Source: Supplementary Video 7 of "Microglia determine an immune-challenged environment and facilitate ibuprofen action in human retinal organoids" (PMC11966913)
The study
The authors grow retinal organoids from human induced pluripotent stem cells, dissociate them into flat cultures, add stem-cell-derived microglia-like cells, and test a viral-type immune stimulus, POLY(I:C), and the drug ibuprofen.

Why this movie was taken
It is part of the basic description of spontaneous calcium activity. Cultures were infected at week 17 with an AAV carrying the calcium sensor GCaMP6s (shown in grey, brighter when calcium rises) under a ubiquitous promoter, so several retinal cell types can express it. Imaging was at about week 20. By the methods, baseline was recorded for 2.5 min, then 5 mM EGTA, which chelates extracellular calcium, was added and recording continued at once for about 2 min. The matching figure panel uses cultures with microglia-like cells; the caption does not confirm this, and no separate microglia channel is evident. Single panel. The stated acquisition rate is 12.16 Hz; the printed number has no unit and is probably a frame count. The frame of EGTA addition is not stated. Scale bar 10 µm.

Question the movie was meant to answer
How does spontaneous calcium activity relate to the calcium in the medium?

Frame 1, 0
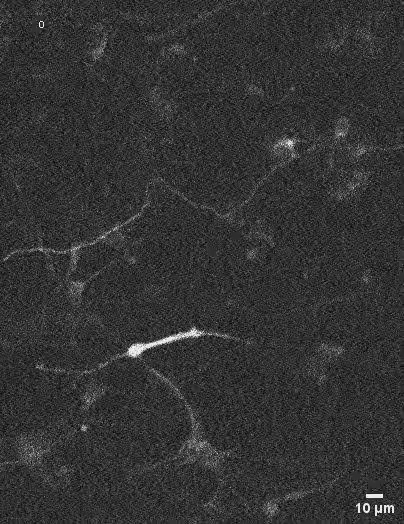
These are human retinal cells that have left the layered organoid and regrown processes on a flat surface, forming a sparse network of small cell bodies joined by long, thin neurites. Cells like these hold cytosolic calcium near 100 nM against a millimolar level outside. Calcium can rise when voltage-gated channels or transmitter receptors open, or when the endoplasmic reticulum releases its store; pumps and exchangers then clear it. GCaMP6s reports these changes with a lag and decays over a second or more, so it blurs fast spikes together. EGTA will bind calcium in the medium and remove the inward gradient. Events that need entry should then fail, while store-driven events could persist for a while, until the stores run down.

At the start, presumably in baseline, one cell stands out: its soma, roughly 8 µm across, and a thick process of about 40 µm are brightly lit, while thinner neurites continuing from it are faint. Its shape suggests a neuron or immature photoreceptor, but the ubiquitous promoter leaves identity open. Most neighbours are dim, consistent with low resting calcium or weak sensor expression. Likewise, the bright cell may be mid-transient, chronically calcium-loaded, or simply rich in sensor; only its changes over time can separate these.

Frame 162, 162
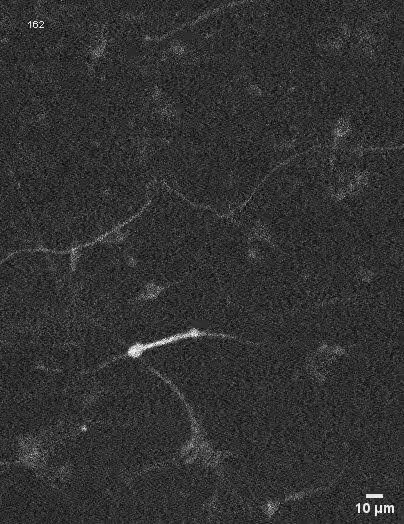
Individual cells are raising and clearing calcium on their own schedules, presumably in baseline while calcium is still available outside. A soma beside the long neurite, already lit at the start, fades to a weak resting glow by about 90, and a small cell beneath that neurite's other end dims over a similar span. A small neighbour at the neurite's right end rises at about 30, and the curved process beneath the bright cell rises near 84, most strongly in its widened end. A previously invisible cell just above the bright one lights up by 108, is brightest around 126 and has lost nearly half its signal by 162. If the clock counts frames, each event rises within a second or two and clears over several: too slow for single spikes, but compatible with bursts of channel-mediated entry or store release, smoothed by GCaMP6s. Their staggered timing argues against a network-wide burst.

The bright cell stays lit for about 13 s, its soma wavering by only some 10% without a clear trend, while its thin left neurite flickers between weaker and clearer states. Sustained calcium or abundant sensor fits the soma, with small events riding on it. The newly lit cell also shows that dark areas can hold sensor-bearing cells at low calcium.

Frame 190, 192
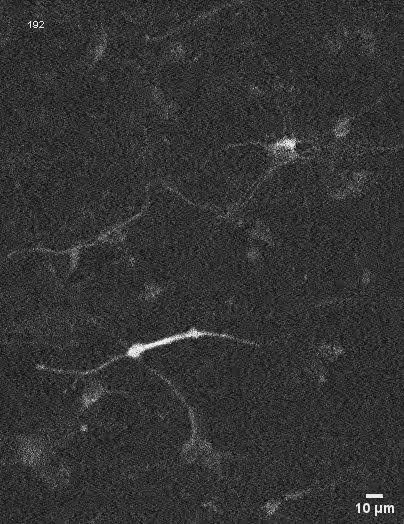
Three cells now raise calcium within about 2.5 s (if the clock counts frames), at slightly different moments. A weak cell below the bright one appears by 168. A soma along the long neurite, the one that was fading at the start and is dark at 168, is lit again by 174 together with several radiating processes, and stays high through 192. Its return after about 7 s of rest shows that whatever supplies its calcium had recovered. Onset within about half a second across soma and neurites suits depolarisation opening voltage-gated calcium channels, probably during a spike burst, though fast store release is not excluded. The long neurite shows no matching rise, so it may belong to another cell.

The bright cell then fires its own transient: between 180 and 192 its soma brightens and its thin neurites light along their length out to a swollen tip. A high baseline or abundant sensor therefore underlies real activity. Thin neurites, with much membrane per volume, should show entry strongly. The cell above it keeps fading. Such activity suggests calcium entry is still available, but cannot date EGTA addition.

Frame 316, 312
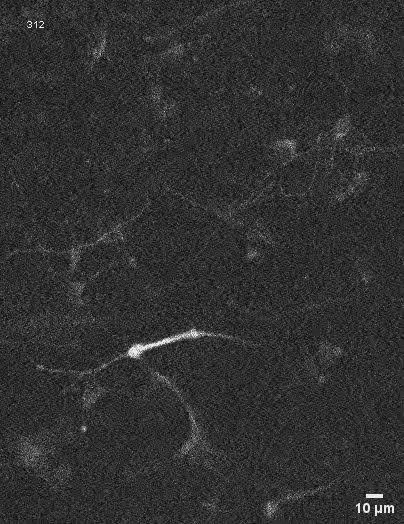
The cell with radiating processes is ending a long calcium event while others begin theirs. It holds its high level to about 252, then dims from 276 to 312, its thin neurites largely lost while the soma still glows weakly. If the clock counts frames, that is a plateau of over 6 s and a decline of about 5 s, longer than GCaMP6s decay alone would give. Prolonged firing or continued store release probably sustained it, until pumps and exchangers outpaced supply. A small neighbour follows its own course, peaking around 228–252 and fading by 294.

The bright cell's neurites dim by 276, then partly recover, suggesting a smaller second rise over its high baseline. Meanwhile, a cell below the long neurite emerges by 276, and the curved process beneath the bright cell brightens from 294. These fresh rises argue against a global loss of calcium entry, so the fading cell need not reflect EGTA, although store-driven rises could outlast its addition.

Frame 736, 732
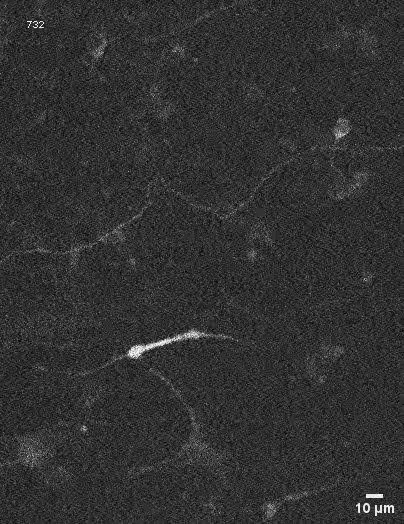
Activity continues as a rotation among cells, each rising quickly and clearing slowly on its own timetable. The cell with radiating processes and the one below the long neurite have both cleared their calcium by about 384 and stay at rest. The long neurite lights along its length at about 366, 522 and 678, and the branched soma beside the curved process, its side process and the fine neurite at the lower left rise at the same counts. Repeated rises with no detectable lag suggest that these are parts of one neuron, or of tightly coupled cells, probably firing bursts. The bright cell does not rise with them, so a focus shift is a poor explanation.

The curved process and its widened end keep a separate rhythm, rising near 456 and 564 and clearing most of that by 732, so they are probably a different cell lying against the branched soma. The bright cell's thin neurites rise at 420 and 486, stay clear to about 660 and then lose roughly half their signal by 732, while its soma stays lit. A soma at the long neurite's right end behaves differently again: from about 480 it brightens steadily, by some two thirds over 20 s, which looks more like sustained entry or slow release than a burst. Nothing here looks like EGTA removing calcium entry.

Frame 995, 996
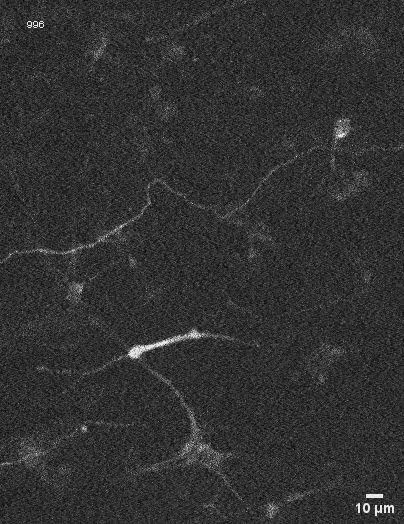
Several cells raise calcium again, in groups that keep separate timing. The long neurite, the branched soma with its side process, and the fine neurite at the lower left rise together near 776, 912 and 972, as they did earlier, which strengthens the view that they are one neuron's arbor or tightly coupled cells. The curved process rises instead near 754 and 958, fully clearing between, so it is not driven by the same bursts. The bright cell's thin neurites fire at 774 and 810, sink to near their lowest level by about 950, then fire again near 972, while its soma stays high. Two of these coincide with the long neurite's, but other bursts do not, so a shared drive between the two remains a guess.

Two rises are clearly local. A soma just above the bright cell, not evident at 822, is lit by 834–846 and almost clear by 948; another beneath the long neurite lights from about 912 and stays raised at 996. Both probably reflect bursts of calcium entry or store release followed by pump-driven clearance. The soma at the long neurite's right end keeps climbing slowly and now holds about twice its level at 480.

No lasting, network-wide loss of calcium has appeared. If the clock counts frames from the start of baseline, 996 is about 82 s, before the planned EGTA addition.

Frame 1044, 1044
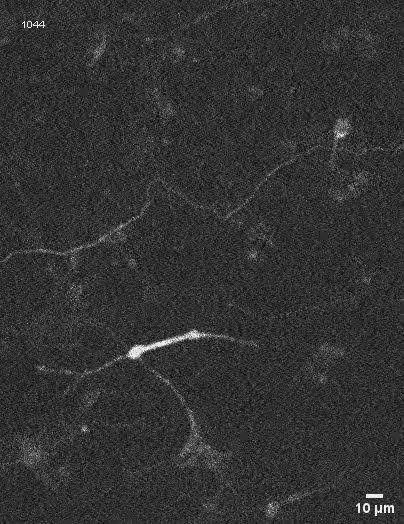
Several cells are now clearing calcium after recent bursts, while at least one other begins a rise. The soma beneath the long neurite, raised since about 912, declines from about 1000 and has lost more than half its signal by 1044. If the clock counts frames, its episode lasted about 10 s, probably a burst of entry or store release that pumps and exchangers then outpaced. The long neurite, the fine neurite at the lower left and the branched soma weaken together over the same 4 s, as expected for one cell clearing its burst of about 972. The curved process also falls, from its own separate rise near 958.

The opposite happens nearby: a faint soma below the bright cell's left neurite emerges around 1026 and stays visible to 1044, and that neurite becomes somewhat clearer. These rises argue against bleaching, a general loss of calcium entry or defocus as the cause of the dimming. The soma at the long neurite's right end stops its long climb near 1020 and starts down. Nothing here yet suggests EGTA acting.

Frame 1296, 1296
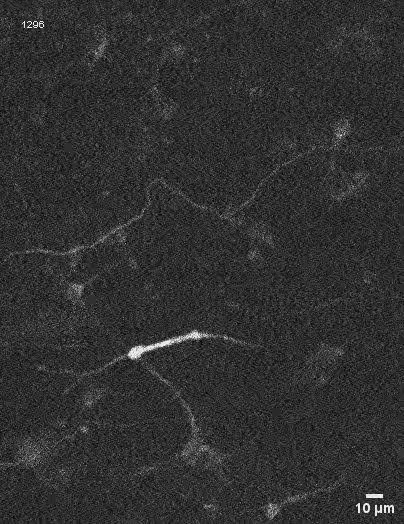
The culture continues its rotating activity, with a cluster of cells raising calcium between about 1104 and 1176, in sequence rather than together. A soma beside the cell at the long neurite's right end lights first, at 1104, and clears by about 1220. The long neurite, branched soma and fine neurite fire together near 1110 and 1166, the bright cell near 1128, and the soma below the bright cell's left neurite at 1134. A cell at the bottom edge steps up at about 1116 and stays raised. The curved process, low until then, rises near 1178, about 18 s after its previous rise, and is clearing again by 1254–1296. That independent timing confirms that it is a separate cell from the branched soma. Loose clustering of the others could reflect shared input or chance.

The soma beneath the long neurite, active around 912–1044, is lit again by 1212 and still raised at 1296. Its recurrence suggests repeated bursts, with calcium entry or stores recovering between them. The soma at the long neurite's right end loses its slowly built load over the same interval, returning to about its starting level by 1200. Such a slow rise and fall, over about a minute, differs from the burst-like events around it. If the clock counts frames, 1296 is about 107 s, still within baseline.

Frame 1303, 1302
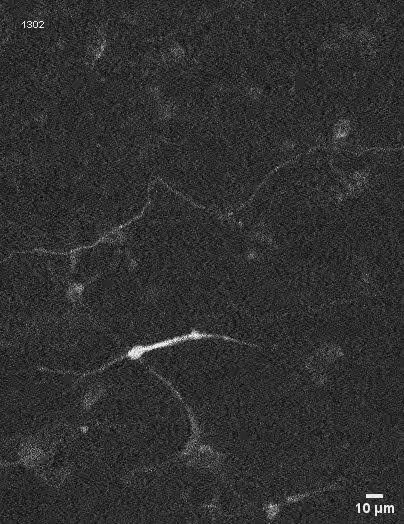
The network holds its calcium state over these six counts, about half a second if the clock counts frames. The soma beneath the long neurite is still raised, so its second episode has now lasted at least 7 s. That is far longer than GCaMP6s would take to decay after a single brief rise, so continuing entry or store release is probably balancing the pumps.

The bright cell's soma and thick process stay high, and its thin neurites, the long neurite and the curved process all remain visible. Small differences in the faint fork of the bright cell's left neurite and around the branched soma are no larger than frame-to-frame noise or a slight focus shift, so they are not evidence of new calcium events.

No cell clearly starts or ends a transient, and there is no abrupt loss of signal of the kind that might suggest EGTA had cut off entry. So short an interval cannot test slower effects such as store depletion.

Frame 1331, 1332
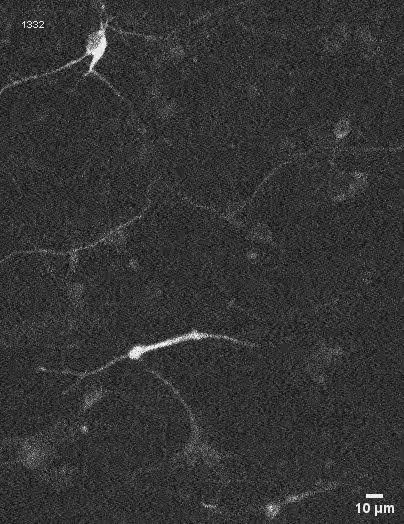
A neuron-like cell near the upper edge suddenly loads its cytoplasm with calcium. It is a faint soma through 1320, but by 1326 the soma and several processes are strongly lit, roughly five times the resting level in the soma, and they stay high at 1332. If the clock counts frames, this onset takes at most half a second, about 110 s in. Such a nearly simultaneous rise across soma and neurites probably reflects a spike burst opening voltage-gated channels, though store release could add to it. The paler rounded area in the soma is probably the nucleus, which GCaMP6s enters poorly. Its speed and spread recall the radiating-process cell at 174, but it is a different cell, more than 100 µm away, so this kind of burst is not special to one neuron.

Meanwhile, the soma beneath the long neurite fades, reaching roughly a third of its peak by about 1332; its second episode has lasted about 10 s, much like its first. The long neurite shows no matching rise, so the burst has not visibly recruited it. Such a large new transient suggests calcium entry remains available.

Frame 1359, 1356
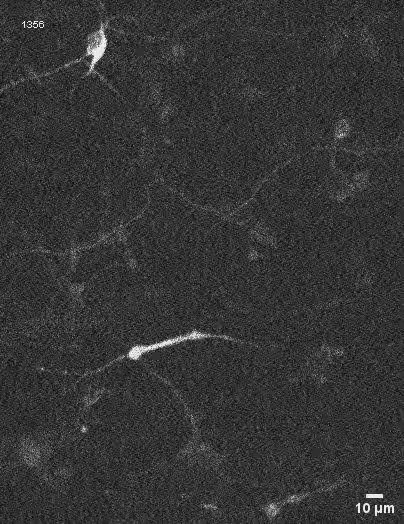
The neuron-like cell near the upper edge holds its soma calcium high through 1356, about 2.5 s after onset if the clock counts frames, losing only a few percent, while its thin left process loses about a quarter of its signal. Thin neurites have much membrane per volume, so pumps and exchangers can clear them sooner than the soma. The held soma level suggests continued firing or store release, since a single brief rise would probably be visibly decaying by now.

The bright cell's thin neurites also weaken, by about a third, although its soma and thick process barely change; the same difference between thin and thick compartments may apply there. The curved process is near the end of its slow clearance from about 1178, and the long neurite declines too. None of these cells starts a new rise, and the soma near the long neurite's right end is at most slightly clearer. This staggered clearance is not the abrupt general loss expected if EGTA had stopped calcium entry, and it does not show that the burst spread to other cells.

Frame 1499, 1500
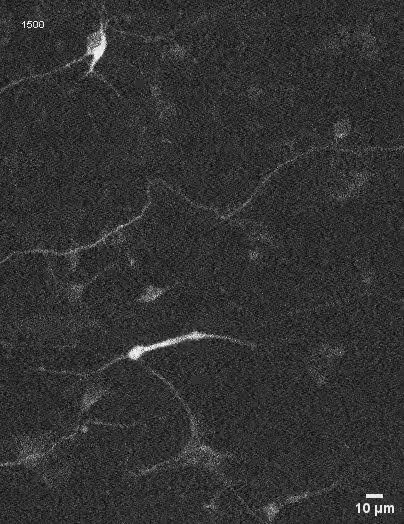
The neuron-like cell near the upper edge fires a second burst before clearing the first. Its soma declines steadily to about half its peak by 1464, with its left process nearly lost, then jumps back between 1470 and 1488 to almost the first level and remains high at 1500. Renewed channel opening on top of incomplete clearance is likely. The long neurite, branched soma and fine neurite at the lower left also fire within about half a second of it, near 1480, and the bright cell's neurites rise at about 1476. Shared input could explain this, but the upper cell's first burst had no such company, so coincidence remains possible.

Other cells act separately. The curved process rises near 1382, about 17 s after its previous rise, and is brightest around 1400 down to its widened end. Its last four rises have come every 16–18 s, which suggests a cell with its own pacemaker or a slow calcium cycle of stores and entry. A soma just above the bright cell, silent at 1428, is lit by 1452 and still raised at 1500, probably the cell active around 840.

If the clock counts frames, this is about 123 s, still baseline, and such fresh rises fit intact calcium supply.

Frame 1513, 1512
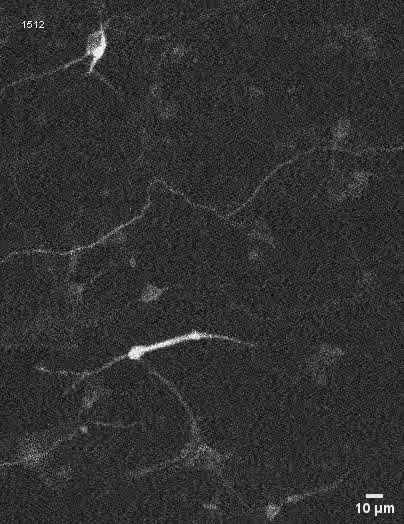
The bright cell's thin neurites become slightly clearer over about 1 s (if the clock counts frames), continuing a rise that began near 1476. Its left neurite strengthens out to the swollen tip, a side branch emerges by 1506 and is plainer by 1512, while soma and thick process barely change. A modest burst of calcium entry over the high baseline would do this, because thin branches respond strongly and a very bright soma may hide a small rise. The step is small, but the neighbouring neurites keep their places, so a focus change is not needed to explain it.

The long neurite and the fine neurite at the lower left weaken a little together, as expected for cells clearing the burst of about 1480. The soma just above the bright cell dims as well, probably because pumps are clearing the episode begun by 1452. The upper-edge neuron-like cell keeps its soma calcium high, so there is no general loss of the kind EGTA might cause.

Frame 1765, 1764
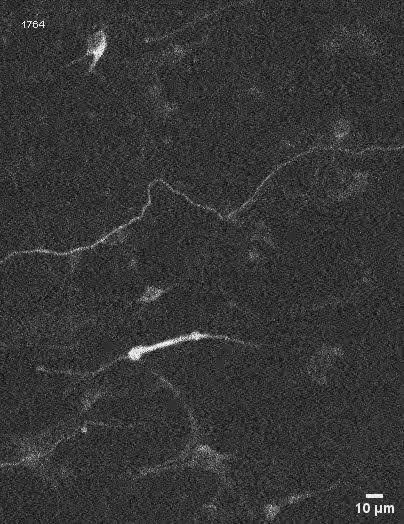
The neuron-like cell near the upper edge keeps its calcium high by firing again and again. After its burst at about 1476 it declines, jumps back at 1590, declines slightly and jumps once more at about 1686; by 1764 it has lost roughly a quarter and its left process is nearly gone. If the clock counts frames, these bursts come about 8–12 s apart, so its 36 s of elevated calcium is a chain of events piling up faster than pumps can clear them, rather than one long burst. A soma beside the long neurite's right end, last active around 1104–1220, lights again near 1560 and is almost gone by 1680, another brief episode of entry or release followed by clearance.

The curved process rises near 1574, again about 16 s after its previous rise, then clears. The long neurite, branched soma and fine neurite fire together near 1548, 1684 and 1758. The two groups therefore alternate because they are independent cells with their own rhythms. The soma above the bright cell remains lit, with fresh small rises near 1524 and 1626, so it too is being driven repeatedly.

At about 145 s, just before planned EGTA addition, the long neurite is near its strongest, so there is still no general shutdown.

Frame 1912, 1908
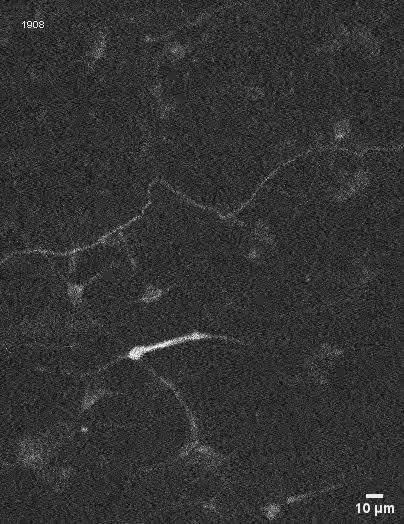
The upper-edge neuron-like cell finally clears its long calcium load, because no further burst follows the one near 1686. Its soma falls smoothly from about 1704, is at less than half by 1812 and near its resting glow by about 1884. The fall began well before the planned addition of EGTA, near 1824 if recording began with baseline, so ordinary clearance after firing stops is the simpler explanation.

Other cells are still loading calcium at first. A soma beside the long neurite's right end lights near 1780 and clears by about 1890, the curved process rises at about 1782 on its usual schedule, and a soma beneath the long neurite lights with its processes at 1788 and stays raised. The soma below the bright cell's left neurite also rises at about 1806. The long neurite, branched soma and fine neurite fire last near 1758 and then clear gradually.

No clear new transient starts between 1836 and 1908, so EGTA beginning to act cannot be ruled out. The gap is only about 6 s, however, and the soma beneath the long neurite keeps its calcium, so the fading looks like several cells recovering from recent bursts rather than lost entry.

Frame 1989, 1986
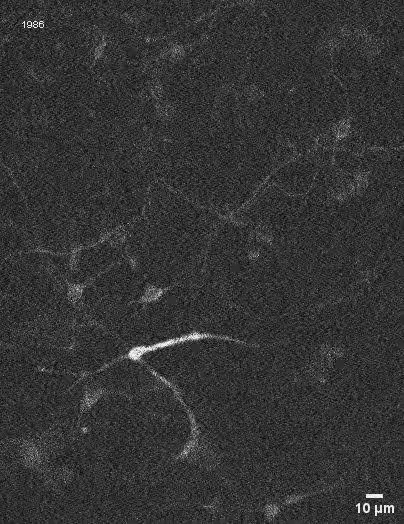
Calcium entry evidently still works, because several cells start fresh rises while others go on clearing. The curved process rises near 1926, keeping its signal down to its widened end while the separate branched soma beside it fades. The soma above the bright cell gains again at about the same time. The bright cell then fires one of its larger transients near 1944: its soma brightens and its left neurite strengthens out to the swollen tip, with a side branch, before weakening somewhat by 1986. The soma beneath the long neurite holds its calcium. These events are as fast and as local as earlier ones, so the lull before 1908 was probably a chance gap rather than a shutdown.

The long neurite, branched soma and fine neurite continue the slow decline that followed their last burst near 1758, a long silence but not longer than one they showed early in the movie. Fine processes near the long neurite's right half become visible at 1986, probably because focus begins to shift, perhaps as fluid arrives. If the clock counts frames from the start of baseline, this is about 13 s after the planned EGTA addition, but such unimpaired rises suggest that addition has not yet happened.

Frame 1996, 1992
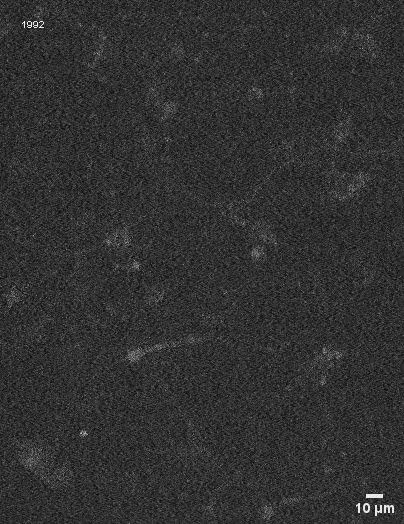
The active cells abruptly lose most of their calcium signal, very probably at the EGTA addition. Between 1986 and 1992 the bright cell's soma and thick process drop to about a sixth of their glow, its thin neurites, the curved process and the branched soma are almost lost, and so is the soma above. The thick process keeps its width as it dims, which defocus would tend to broaden, while cells that had shown no transients, such as the clump at the right, keep about the same intensity. The loss therefore falls mainly on cells that had been holding or cycling calcium, which points to a real calcium fall.

If the clock counts continuous frames, the change takes half a second at most, faster than EGTA could mix, pumps clear calcium and GCaMP6s release it. A pause in recording during the addition is therefore likely, hiding the true time course. Some disturbance is also clear: the bright cell and a small bright spot near it shift by about 2.5 µm, other cells by 0–2 µm in differing directions, and a few somata become clearer, so a small focus change contributes. Because the cells had been firing normally up to 1986, the slower declines before it were probably ordinary clearance.

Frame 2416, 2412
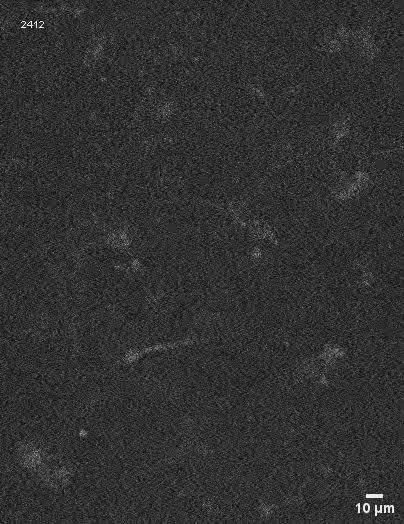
The fast, burst-like activity of the neurons has stopped, as expected if EGTA has removed the calcium that drives entry. From 1992 to 2412, about 35 s if the clock counts frames, no previously active cell lights up; before the jump the curved process alone fired about every 15 s. The visible somata hold a steady, weak glow, and in the bright cell, curved process and branched soma it lies well below the lowest level between earlier transients, so resting calcium has probably fallen too.

Calcium activity has not vanished, however. A soma at the left edge, still lit at 1992, clears by about 2064. An elongated cell above it then rises and falls once, peaking near 2100 at a strength close to that of many earlier transients. Small cells above the long neurite peak near 2094 and 2184, one beside the upper-edge neuron near 2130, and a short neurite to the side of the bright cell near 2220. These sites showed little or no activity before. They rise over 2–3 s and fall about as slowly, unlike the earlier quick rise and slow decay, so release from internal stores, perhaps in glia-like cells, is a plausible source. A shift in focal plane could have revealed cells not seen earlier.

The bright cell never regains its former level. No washout tests recovery.

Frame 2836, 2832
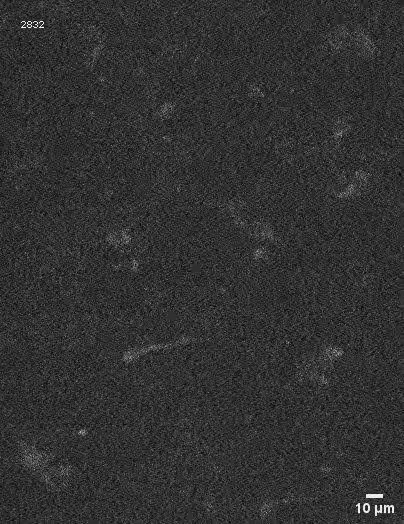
The neurons that fired before the jump stay silent, which strengthens the view that their activity depends on calcium entering from the medium. Over this interval, about 35 s if the clock counts frames, none of them shows a calcium rise, and the silence since the jump near 1990 has lasted about 69 s, longer than the gaps seen in the regularly active cells. EGTA also removes the calcium on which spike-evoked transmitter release depends, so lost synaptic drive may contribute.

A few other cells still produce slow, local rises. A cell beside the upper-edge neuron peaks near 2430, its second event, and another close to that neuron peaks near 2544. A short neurite above and to the side of the bright cell is raised from about 2610 to 2670, and a small cell above the long neurite peaks near 2796; both had risen once since the jump. Recurrence at the same places makes noise unlikely and suggests store release, or a little residual entry, that can refill between events.

The bright cell's soma and thick process hold a weak glow, but the swelling at the process's far end creeps toward the soma while the soma itself slides slightly the same way. Without washout, cell damage cannot be excluded.

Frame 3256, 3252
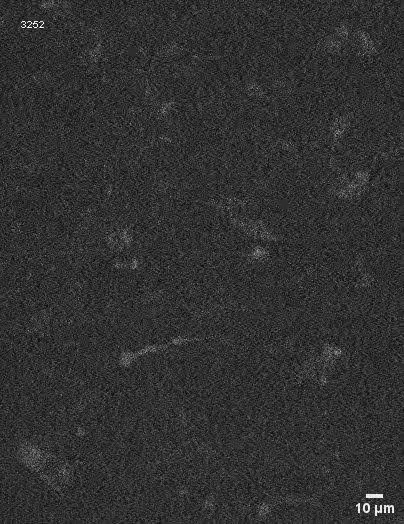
The neurons stay silent for another 35 s or so (if the clock counts frames), making about 104 s since the jump near 1990. That is close to the whole planned EGTA recording. No soma and its processes light up together, as they did repeatedly before, so calcium entry probably drives those large events, directly or by keeping stores filled and transmitter release working.

Slow events become fewer and weaker. The short neurite above and to the side of the bright cell rises again around 2870–2930, its third event, and the small cell above the long neurite has a third and smaller rise near 3084. A soma to one side of the upper-edge neuron brightens in steps from about 2980, is clearest near 3170 and then fades. Dwindling size would fit stores running down without calcium outside to refill them; in other glia, store-driven signals need entry for refilling (PMC5585307). The numbers are too small to be sure.

The bright cell is changing shape. The swelling keeps drawing toward the soma, leaving a process about a tenth shorter than just after the jump, and it brightens by about half while the shaft separates into lumps. Beading and retraction of a stressed or loosening neurite is likely. Without washout, loss of entry cannot be separated fully from damage.

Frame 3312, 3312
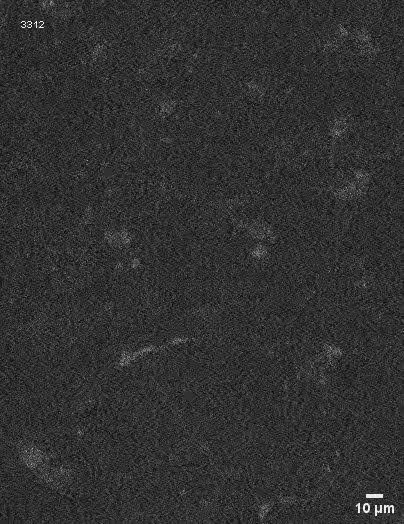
The previously firing neurons stay silent for another 5 s (if the clock counts frames), about 109 s after the jump near 1990. No soma or process shows a clear new calcium rise, and the soma to the side of the upper-edge neuron continues to fade. So short a quiet spell means little alone, since baseline had brief pauses too, but it extends a silence of the fast, burst-like events that fits lost calcium entry.

The bright cell's soma and thick process, the cells above it and the right-hand somata keep their weak glow. They are probably holding calcium near rest, with the little that leaks into the cytosol balanced by pumps. Because GCaMP6s is a soluble cytosolic protein, its retention argues against widespread rupture of these cells, though subtler damage remains possible.

The thin neurite beyond the bright cell's swelling comes and goes near the detection limit. The process stays beaded and shortened, without a visible further step in so brief a time.

